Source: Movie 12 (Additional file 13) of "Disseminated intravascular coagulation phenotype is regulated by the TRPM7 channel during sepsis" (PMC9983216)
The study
The authors ask whether the cation channel TRPM7 has a role in clotting and blood flow changes caused by bacterial endotoxin (LPS), using cultured endothelial cells, mice, rats, patient samples and living zebrafish larvae.

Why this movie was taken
It is one of a set of four conditions, saline or endotoxin, with or without FTY-720, a non-selective TRPM7 inhibitor. This one is saline plus inhibitor, with no endotoxin. A Tg(fli1:eGFP)y1 larva was injected in the heart with 20 nL saline at 4 days post fertilization and immersed in FTY-720 (0.5 ng/μL). eGFP (green) labels endothelial cells, outlining vessels, and platelets (thrombocytes). Single panel, confocal. The methods for this assay describe imaging about 24 h after injection, at 5 days, in a segment of the caudal vein above the midgut, every 2 s for 60 s; the file has 36 frames, so its exact timing is unsure. No clock, scale bar or labels are visible in the frames supplied.

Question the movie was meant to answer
How do labelled platelets move through the vessels of a saline-injected larva given the inhibitor?

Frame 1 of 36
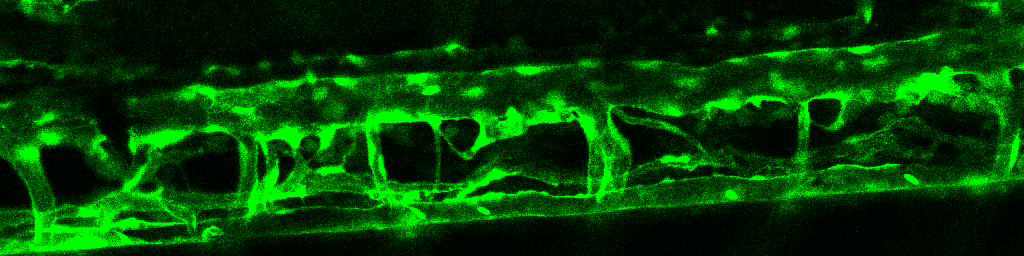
The larva's blood vessels form a closed circuit, and here its endothelial cells, filled with fli1-driven eGFP, outline a wide axial vessel, a parallel vessel along the ventral margin, and a ladder of cross-links between them. The ladder resembles a venous plexus next to the caudal vein, though one frame cannot separate artery from vein. The heart drives blood through these channels. Red cells and plasma are unlabelled, so flow must be read from the scattered eGFP-positive cells that travel in it.

Healthy endothelium normally keeps thrombocytes, the fish counterpart of platelets, from sticking. Endotoxin can make it adhesive and procoagulant, and the study asks whether TRPM7, a cation channel carrying Ca²⁺ and Mg²⁺, contributes. This larva received no endotoxin, so it tests whether FTY-720 alone disturbs flow; the drug also acts on S1P receptors, so an effect would not implicate TRPM7 by itself.

The network now looks continuous and open, with no obvious lumen-filling aggregate. Small, separate oval bodies in the ventral vessel are probably thrombocytes, but they could be endothelial cell bodies until movement distinguishes them. The dark gap across the axial vessel is probably pigment shadowing rather than a break.

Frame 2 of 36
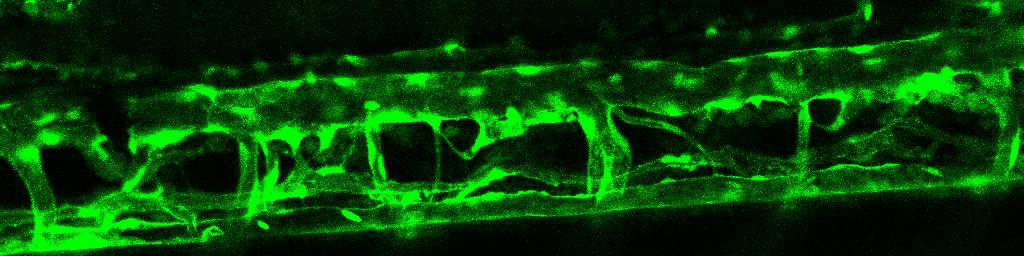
Blood is carrying eGFP-positive cells through the ventral vessel. The oval bodies seen there earlier have left their places, and others now sit at new positions along the same lumen, while the endothelial walls and cross-links stay put. This settles the earlier doubt: these ovals are free cells, not endothelial cell bodies. They are probably thrombocytes, though other fli1-expressing blood cells remain possible. In the axial vessel, two mid-lumen ovals have gone as well. A compact one has appeared beside the lower wall, at the top of a cross-link, with smaller, fainter ones toward the vessel's end away from the dark gap and one beyond the gap. Whether the one by the wall is passing or briefly held needs later frames.

Two frames do not give direction or speed, because the cells look alike and could travel far between samples. Still, the cells remain single and none of the clear ventral ovals has stayed in place, so I see no sign of stable adhesion there. That fits a non-adhesive endothelium under FTY-720 without endotoxin, but one interval cannot show the drug's effect.

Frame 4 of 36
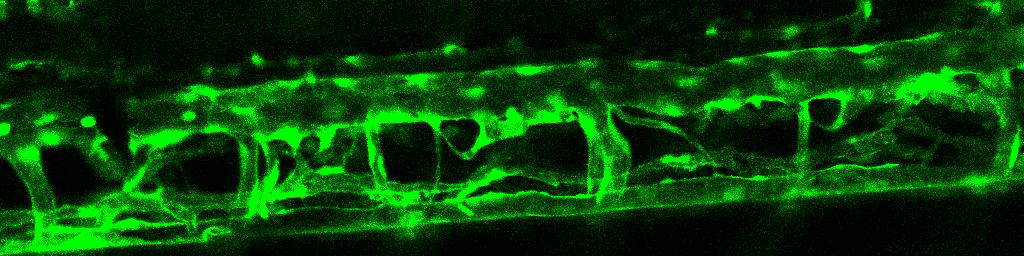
Blood in the axial vessel is streaming toward the dark gap and carrying its labelled cells, probably thrombocytes, along together. One frame after the last note, a loose string of about five cells lay along this vessel, each roughly one equal step nearer the gap than a cell in the earlier string. Three of them now have counterparts another such step on, one just before the gap and two beyond it. Each step is about six vessel widths. Look-alike replacements cannot be excluded for any single cell, but a whole string shifting with roughly the same spacing is best explained by flow. Cells appearing on both sides of the gap also support a shadow over an open lumen.

The oval at the top of the cross-link left within one frame, so it was passing, or at most paused briefly. The stationary bright patches around the moving cells are probably endothelial cell bodies in the wall.

Traffic in the ventral vessel is sparse and uneven: both earlier ovals near the gap end cleared together, the lumen briefly held no obvious free cell, and one elongated cell now lies further along it. Two smaller bodies lie nearer the gap, one against bright endothelium; their contact is untested. I see no aggregate or persistent attachment so far.

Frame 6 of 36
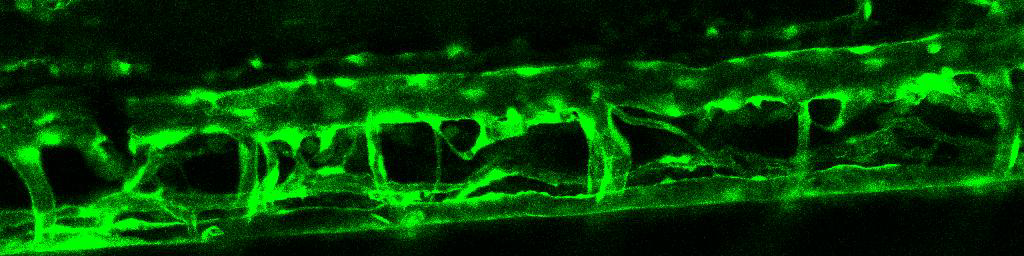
The circulation has cleared every free cell seen in the last note. The cells on both sides of the dark gap had gone one frame later, as had the two small ventral bodies near the gap, so none was firmly attached; only a faint candidate remained in the axial vessel. A new rounded cell now lies near the upper wall at the end where axial blood enters, too briefly seen to call adherent, and a small body lies over the mouth of the wide cross-link.

A bright body has also appeared in the narrow strip above the gap. Its neighbours along that strip have brightened with it, and the strip shifts slightly while the vessels keep still. It is therefore more likely a resident structure moving into the focal plane than a blood cell arriving.

The ventral vessel did the same as the axial one: its elongated cell left, and another with a similar slant now lies elsewhere in the lumen. The shape need not be a stretched cell; fast movement during line scanning could shear a round one, so flow there may be quicker than where cells look round.

The walls are unchanged and no cells have clumped. Labelled cells, probably thrombocytes, still pass intermittently, as expected of an endothelium that is not capturing them.

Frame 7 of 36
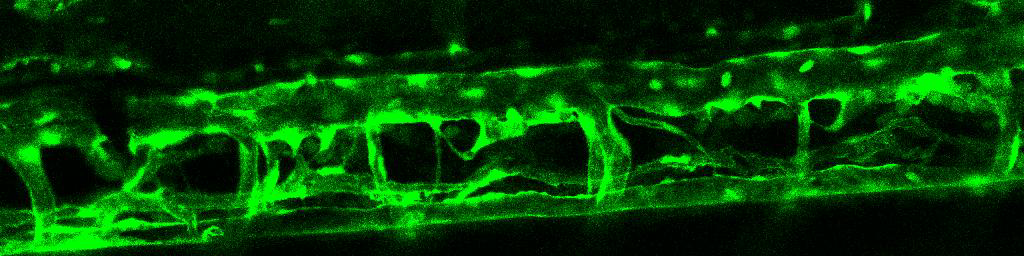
The axial vessel is now carrying three separate labelled cells, probably thrombocytes, in a stretch where the previous frame showed none. The rounded cell near the upper wall has gone, so it was not firmly held. It is probably one of the three, since it lay about one step upstream, given the flow toward the dark gap seen earlier. The small body at the mouth of the wide cross-link has gone too, and a faint cell now lies about one step nearer the gap.

The three cells are spaced apart and lie within the lumen rather than against the lower wall. They therefore look like cells suspended in moving blood, not a cluster building on endothelium. One looks round and two are ovals tilted differently, perhaps because they tumble as they travel.

The slanted cell in the ventral vessel has also cleared, and a smaller one now lies much further from the gap; it may be the same cell, which would mean ventral flow runs the opposite way. The bright body in the strip above the gap persists, as a resident structure should.

Delivery is uneven, but the vessel walls and cross-links have kept their form, with no visible aggregate.

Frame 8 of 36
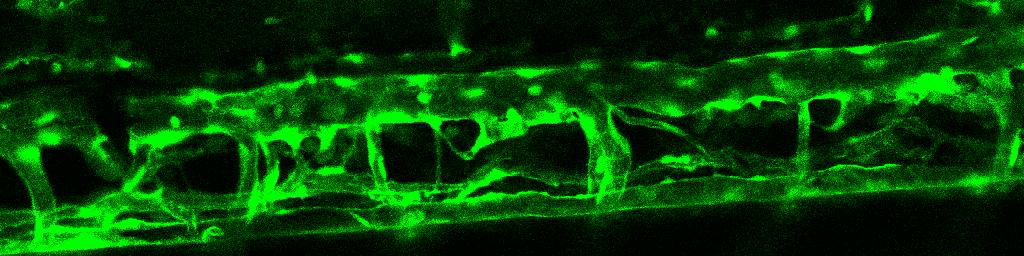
Axial blood has moved its labelled cells, probably thrombocytes, another step toward the dark gap. Two bright cells now lie in the lumen where two of the last trio would be expected, with one or two faint ones ahead of them. A rounded cell near the lower wall beside the gap lies one step on from a faint cell in the previous frame; whether it touches the endothelium is unclear. The spacing has loosened, so the cells need not all travel at one speed, and look-alikes remain possible. A bright oval between the two leading cells was already there before and has not moved, so it is probably a wall cell. Another cell enters at the far end as a slanted streak.

A bright body has also appeared inside the wide cross-link, which held none before. This is probably a labelled blood cell passing through, which would mean the link is a perfused channel. In the ventral vessel, a slanted streak again suggests a fast-moving cell, with a tilt opposite to the axial streak.

The body in the strip above the gap has still not moved, which favours a resident structure. The travelling cells stay single, with no visible aggregate.

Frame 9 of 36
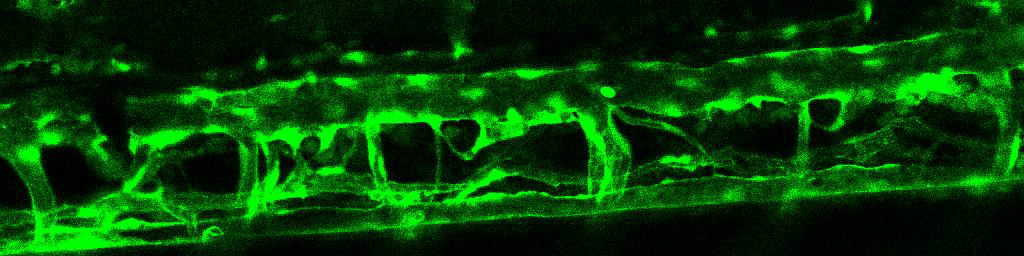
The axial vessel has again carried its free cells away: the bright pair in the lumen and the rounded cell near the lower wall beside the dark gap are gone. That last cell was therefore passing or only briefly held, not firmly bound to endothelium. Two small cells now lie beyond the gap, about one step on from the faint ones of the previous frame, which fits continued flow in that direction. The stationary oval remains, as a wall cell should.

One compact oval, probably a thrombocyte, now lies over the mouth of the wide cross-link. Given the flow direction it is a newcomer from upstream rather than one of the earlier group, and whether it will enter the link or pass by is unknown.

In the link, the bright body has left its place and one lies slightly nearer the axial vessel, along the wall. This is probably the same cell moving slowly, far less per frame than cells in the axial stream, although a second cell could have replaced it. Slow passage in a side channel would fit weak flow between two larger vessels.

The ventral streak has cleared, while the body above the gap persists. I see no aggregate forming.

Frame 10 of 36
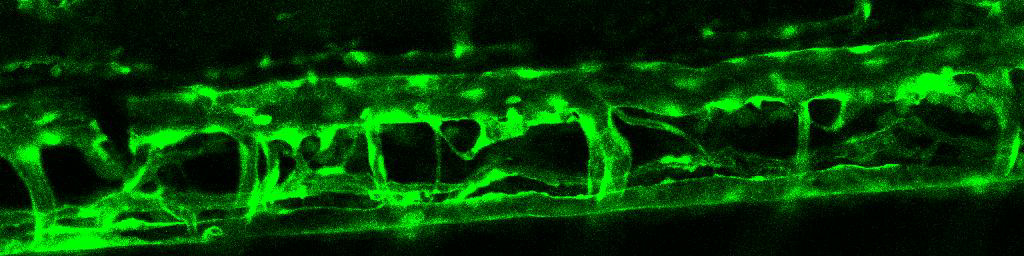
Blood has carried the compact oval, probably a thrombocyte, away from the mouth of the wide cross-link, so the endothelium at that junction did not hold it. A small dim cell now lies about one step nearer the dark gap, as expected if it stayed in the axial stream; look-alike replacement remains possible. Several other labelled cells have arrived in the same vessel: a bright oval near the lower wall closer to the gap, another dim one in the lumen, and a small, flat oval just above a bright wall projection. A dark band separates the flat oval from the projection, so contact is not shown, and its clipped outline may come from motion during scanning.

In the cross-link, the bright body has gone and the wall looks as it did before the body arrived. A labelled cell therefore probably lingered in this side channel for two frames and left, which supports a perfused but slow link without lasting attachment.

The ventral vessel holds no obvious free cell. Delivery of labelled cells remains sparse, with lumens open and no cluster accumulating.

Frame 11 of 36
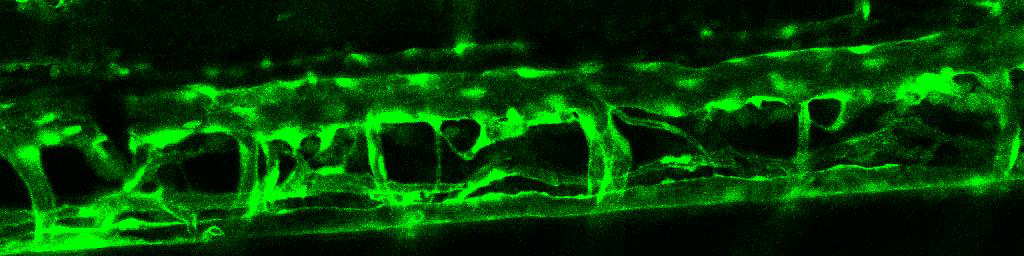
Blood has carried off the small oval cell, probably a thrombocyte, that lay above the bright wall projection in the axial vessel. The projection has kept its height and outline, so the cell has not visibly joined it and there is no sign of the endothelium capturing it. The projection is probably the body of an endothelial cell bulging into the lumen, although a blood cell held there before this interval could look similar.

The other free cells have cleared too. Two flat ovals now lie either side of the dark gap, one close to the lower wall before it and one beyond, each about one step on from a cell in the previous frame. They fit flow toward the gap and past it; one frame cannot show whether the oval by the wall is touching it.

The oval that seems to lie mid-lumen near the projection has not moved while its neighbour was swept away. It is therefore more likely an endothelial cell body in the near or far wall, seen face-on, than a cell in the stream.

The ventral vessel again shows no obvious free cell. A lull in labelled cells need not mean a lull in flow, since red cells and plasma are unlabelled. The walls and cross-links are unchanged, with no aggregate.

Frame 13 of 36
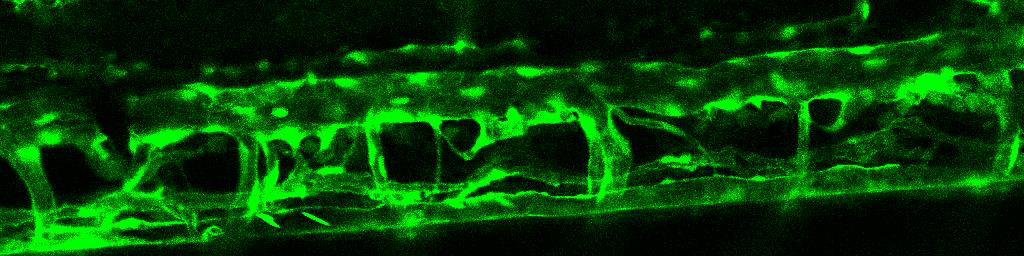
Blood is delivering labelled cells, probably thrombocytes, again to both vessels after a lull one frame earlier, when only a small cell by the wide cross-link and a faint ventral one could be made out. Two steep, slanted streaks now lie in the ventral vessel, with two more slanted cells further along near its upper wall. The axial vessel carries two ovals: a compact one above the lower wall between the gap and the wide cross-link, and a flatter one further back. The flatter one lies about one step toward the gap from the small cell of the previous frame.

The ventral streaks share the same tilt, as expected if the cells are fast and travel the same way during line scanning. If lines are scanned from dorsal to ventral, the tilt implies flow away from the dark-gap end, opposite to the axial stream; scan direction is not given, so this remains a guess. The rounder axial cells may be moving more slowly.

The ovals either side of the gap had both cleared within one frame, so neither was firmly adherent. The mid-lumen oval by the projection persists, supporting a wall cell. No aggregate has formed.

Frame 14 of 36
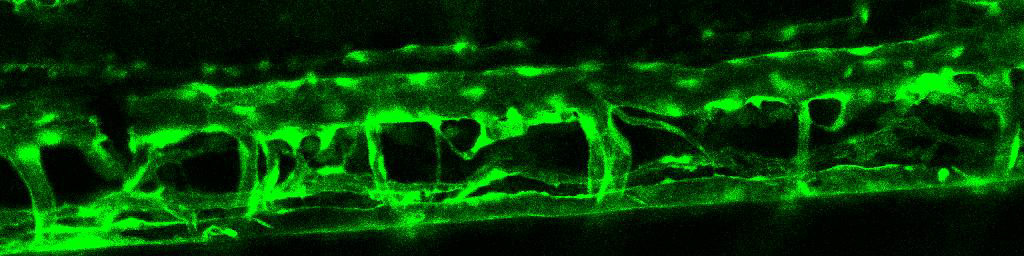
Blood has replaced most of its labelled cells, probably thrombocytes, without the endothelium collecting them. In the axial vessel both earlier ovals have gone, so neither was firmly attached; one small cell beyond the dark gap may be one of them carried past it. Three small, separate cells have now entered at the vessel's far end, where the axial stream arrives.

The ventral vessel holds a scattered batch. One slanted streak has cleared, and a thinner, shorter one with the same tilt lies close to where the other was; a second fast cell on the same path would explain this, though a cell lingering there is not excluded. A rounder cell and several smaller slanted ones lie toward the vessel's far end. They may be the earlier streaks carried away from the gap, but look-alikes are equally possible.

One bright body now abuts the small ring-shaped structure near the ventral wall. It is the spot to watch for adhesion, since a single frame cannot separate contact from passage.

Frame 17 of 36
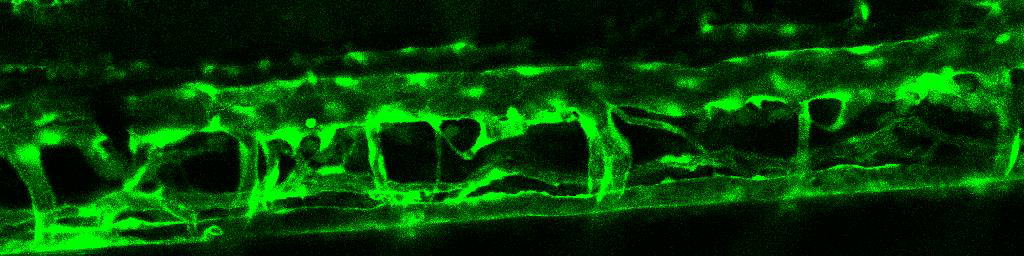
Axial blood carried one group of labelled cells, probably thrombocytes, steadily toward the dark gap over this interval. The three that had just entered at the far end reappeared one step on with a few more behind. The group then spread around the wide cross-link, and its leading cells now lie between the link and the gap. The round cell near the lower wall and the new small bump closer to the gap both lie where group members are expected, so they are probably passing, although neither has been tested for contact. Another cell is entering at the far end.

The ventral vessel received its own batch while the axial group was on its way: a string of about five ovals and a few fainter cells filled it one frame after the last note, and nearly all had gone by the next. Since the axial group was already in view, it was not that batch returning.

The ventral ovals shared the earlier tilt but were plumper than the streaks, perhaps because they moved more slowly when scanned or differed in size.

One frame after the last note, a smaller body lay just clear of the ring-shaped structure; whether it was the same cell leaving or another is unclear. It then vanished, so no lasting adhesion occurred there. Even when crowded, the cells did not build up an aggregate.

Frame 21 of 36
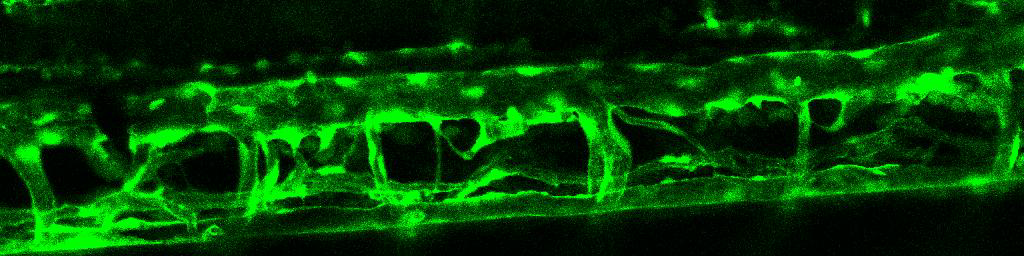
The axial vessel carries a trio of labelled cells, probably thrombocytes, steadily toward the dark gap. Three separate ovals entered near the vessel's far end, then straddled the wide cross-link, then lay along the stretch above the square mesh opening. Now one lies beyond the gap, one just beside it and one further back. The group advanced by nearly equal steps of about six vessel widths, keeping its order and rough spacing. Cells carried in a free stream explain this best; the trio's consistency leaves little room for chance look-alikes.

The round cell and wall bump from the last note both vanished by the next frame, and two small cells then lay beyond the gap where they would be expected, so neither was stably adherent.

A slanted cell lay in the ventral vessel near the gap, and one frame later a thinner one lies much further from it, perhaps the same cell. Its tilt is opposite to that of the slanted axial cells. If scanning produces both tilts, the two vessels carry blood in opposite directions, as an artery–vein pair would. A small bright body now sits by the lower wall near a far cross-link; its contact is untested. No aggregate is visible.

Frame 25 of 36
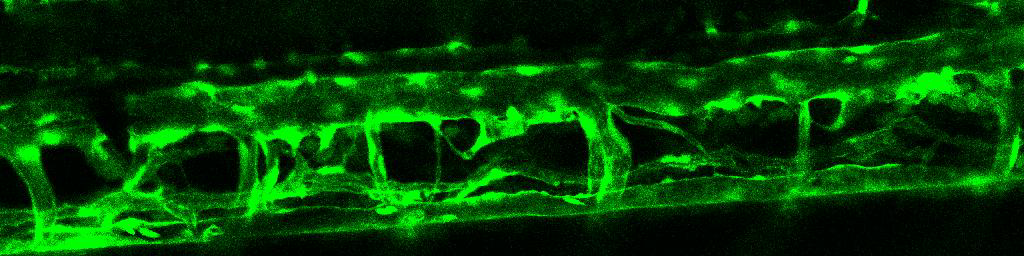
Blood again delivers labelled cells, probably thrombocytes, to the ventral vessel in a batch. That vessel had held no obvious free cell, then a single one at the gap end, then a single slanted one well beyond the wide cross-link, possibly the same cell carried away from the gap. It now carries about seven at once: a loose row near its middle, one by the wide cross-link, and three or four close together near the ring-shaped structure. This repeats the earlier string, so delivery is intermittent; uneven cell release or return from the tail could cause it, but neither is visible here.

Most share the earlier ventral tilt, consistent with a common flow direction. The crowded ones lie against bright endothelium, but one frame cannot show attachment.

In the axial vessel, the oval beside the dark gap cleared within one frame. The small body by the far cross-link left as well, and a cell then appeared in turn before the wide cross-link, further along and beyond the gap. These roughly equal steps fit one cell carried by the stream, so it was not held. Its passage beyond the gap supports pigment shadowing over an open lumen. The ventral cells remain separate, despite crowding.

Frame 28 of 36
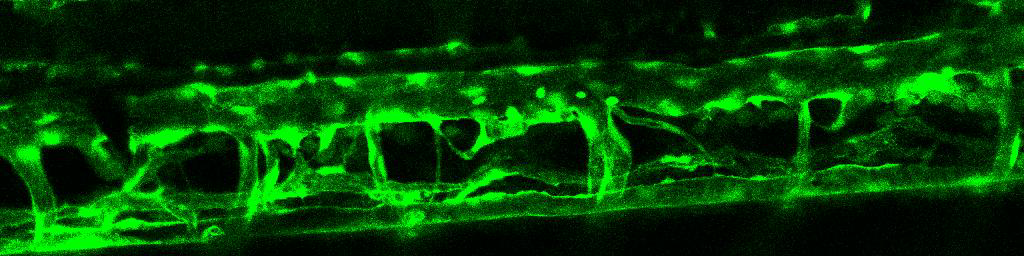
Blood is carrying a loose group of labelled cells, probably thrombocytes, down the axial vessel toward the dark gap. Three or four separate ovals entered at the far end, four or five lay part-way along one frame later, and a similar string now spans from the wide cross-link to near the square mesh opening. The group shifted together over two frames by steps like those of earlier groups, although individual identities remain uncertain.

The ventral batch cleared within one frame, including the cells against the endothelium, so that contact was not firm. A few cells then appeared further along, away from the gap, and none is obvious now. This fits opposite ventral flow, probably venous return beneath the dorsal artery. In zebrafish larvae the caudal artery and vein do carry red cells in opposite directions (PMC9251365). The axial group was already entering while those ventral cells were still in view, so it is a separate batch rather than the same cells returning through the heart.

One bright round cell sits at the cross-link's mouth. It is probably the trailing member of the string, although its contact is untested. The others stay separate, with no aggregate.

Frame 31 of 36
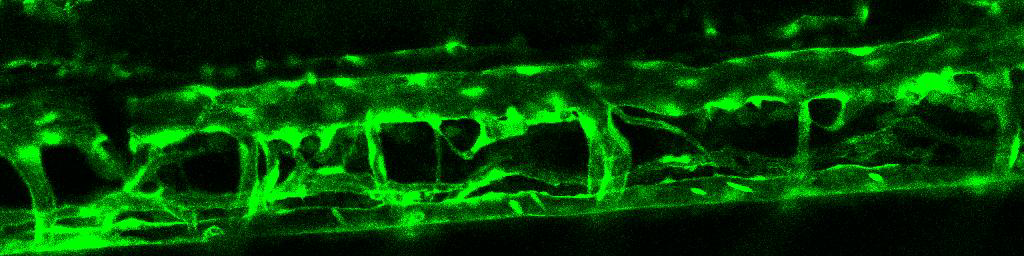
Blood has carried the axial group, probably thrombocytes, onward and then delivered another batch to the ventral vessel. One frame after the last note, two clear ovals and a fainter one lay closer to the dark gap, as expected if the group kept moving that way; any others had probably left the focal plane. The round cell at the cross-link's mouth cleared too, so it was not firmly held.

One slanted cell was then passing along the ventral vessel near the ring-shaped structure. After a frame with almost no free cell in either vessel, about six now lie spread along the ventral lumen. An axial group followed by a ventral batch fits cells turning round in the tail and returning through the vein, although the turn is out of view.

Steep, narrow cells and flatter, plumper ones share this vessel in a single frame, so shape alone does not rank their speeds reliably. The cells remain separate, and the lumens stay open without an aggregate.

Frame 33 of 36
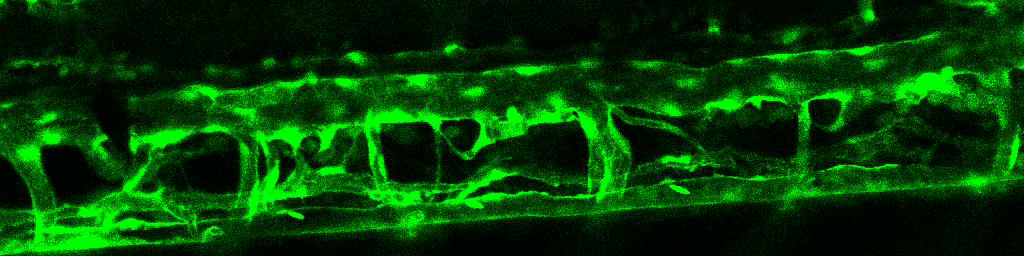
Blood emptied the ventral vessel of its labelled cells, probably thrombocytes, within one frame, then brought in a smaller batch. None of the six or so cells stayed, so even in a crowded batch the endothelium did not hold any firmly. Three well-separated ovals now lie along the lumen with the familiar shared tilt, consistent with a common flow direction. One sits close to a position occupied two frames ago, but that spot was empty in between, so it is a new arrival rather than a lingering cell. The middle oval lies just under the upper wall; its contact is untested.

I saw no clear axial group between these two ventral batches. This weakens my idea that each ventral batch is an axial group returning from the tail, although fast cells could have crossed between samples, or slower ones been delayed out of view. The walls keep their form, and no aggregate has appeared.

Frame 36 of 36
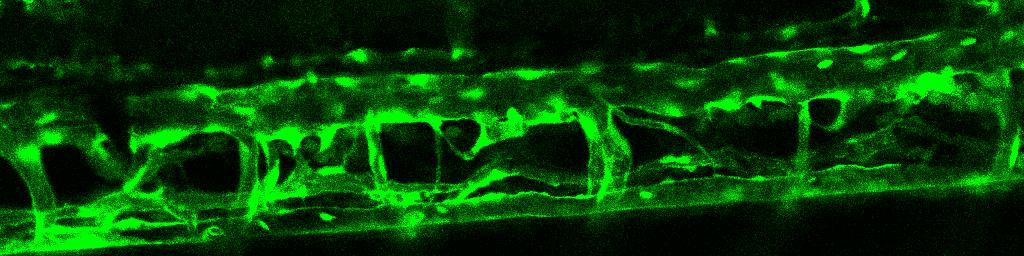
Blood clears one sparse ventral batch of labelled cells, probably thrombocytes, and then carries cells in both main vessels at once. One frame after the last note, only one oval remained in the ventral vessel, further from the dark gap. It could be the trailing cell of the three, which supports ventral flow away from the gap. The middle oval under the upper wall had gone, so it was not firmly held. After a frame with no clear free cell in the ventral vessel and only faint ones in the axial, four separate ovals now occupy the ventral lumen. Three bright ovals and a fainter one lie at the axial vessel's far end, where earlier groups entered.

The axial ovals tilt opposite to the ventral ones, again consistent with paired, opposing flows. Their simultaneous arrival further weakens my idea of a fixed axial-then-ventral order.

The oval by the wall projection stayed put, as a wall cell should. Across this short recording I found no stable capture or aggregate. That fits unobstructed flow under FTY-720 without endotoxin, but the drug's effect can only be judged against the other conditions.

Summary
The heart drives blood through endothelial channels in the larva's tail: a wide axial vessel, probably the caudal artery, a ventral vein and a venous mesh between them. Labelled cells, taken by the study to be thrombocytes, travel in this stream; red cells and plasma are unseen.

From frames 1–2, free cells changed position while the walls stayed put. In the axial vessel, groups moved toward the dark gap by similar steps, about six vessel widths or a quarter of the view per frame: frames 2–4, 6–8, 14–17, 17–21 and 26–29. Ventral cells probably ran the opposite way and further per frame, in batches around frames 13–15, 25–26 and 31, each largely cleared by the next frame or soon after. One cell lingered in a wide cross-link over frames 8–9 and left by frame 10. By frame 36 both main vessels carried separate cells.

Cells near walls repeatedly cleared, and no aggregate formed. That fits non-adhesive endothelium, which normally limits thrombocyte capture. At the stated 2 s interval, 36 frames would span about 70 s, but the true timing is unsure.

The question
The labelled cells move as single, separate bodies through open vessels, often in loose batches, without firm attachment or clumping. The movie answers this partly. Clearance is clear: the ventral cells near the gap in frame 1 had gone by frame 2, the axial trio of frame 7 had left its positions by frame 8, and the crowded batch of frame 25 cleared one frame later. Axial direction is well supported, because whole groups shift together and reversed steps occur no more often than expected between unrelated frames. Ventral direction rests on fewer matches and on the cells' tilt.

Absolute speed is not measurable without a scale or sure timing, and look-alike cells limit identity. Brief contacts would be missed. The movie cannot show whether FTY-720 changed flow, or whether TRPM7 is involved. Free cells also turn over between frames in the study's saline and endotoxin movies without inhibitor, so clearance alone does not separate the conditions. That needs matched counts and speeds, and a test more selective for TRPM7; FTY-720's phosphorylated form acts on S1P receptors (PMC10635799).

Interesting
1. Moving cells tilt oppositely in the two main vessels (frames 13, 21, 36): nearly all ventral cells lean one way and about four fifths of axial cells the other. Scanning may shear them according to flow direction, and the tilts agree with the directions inferred from the cells' steps. The steeper ventral tilt would mean faster flow there. I am fairly confident of opposing flow, less so of the speed difference. Reversing the scan direction should change the tilt, and high-speed imaging would give true velocities.

2. Labelled cells reach the ventral vessel in batches separated by nearly empty frames (13–15, 25–26, 31). The counts vary about three times more than independent arrivals would, so chance alone fits poorly. Intermittent release, temporary storage upstream or heartbeat-linked sampling could explain it. Confidence in the cause is low. Longer, faster recordings with a thrombocyte-specific cd41 reporter, a red-cell marker and heartbeat timing would test it.

3. Faint rounded bodies lie in the mesh beneath the axial vessel and appear to stay there throughout. In other zebrafish work, this region houses blood-forming cells (PMC6341084), so they might be resident haematopoietic cells; rounded endothelium is an alternative. Confidence is low. Imaging with runx1 or cd41 reporters and a separate endothelial marker, in z-stacks, would distinguish them.

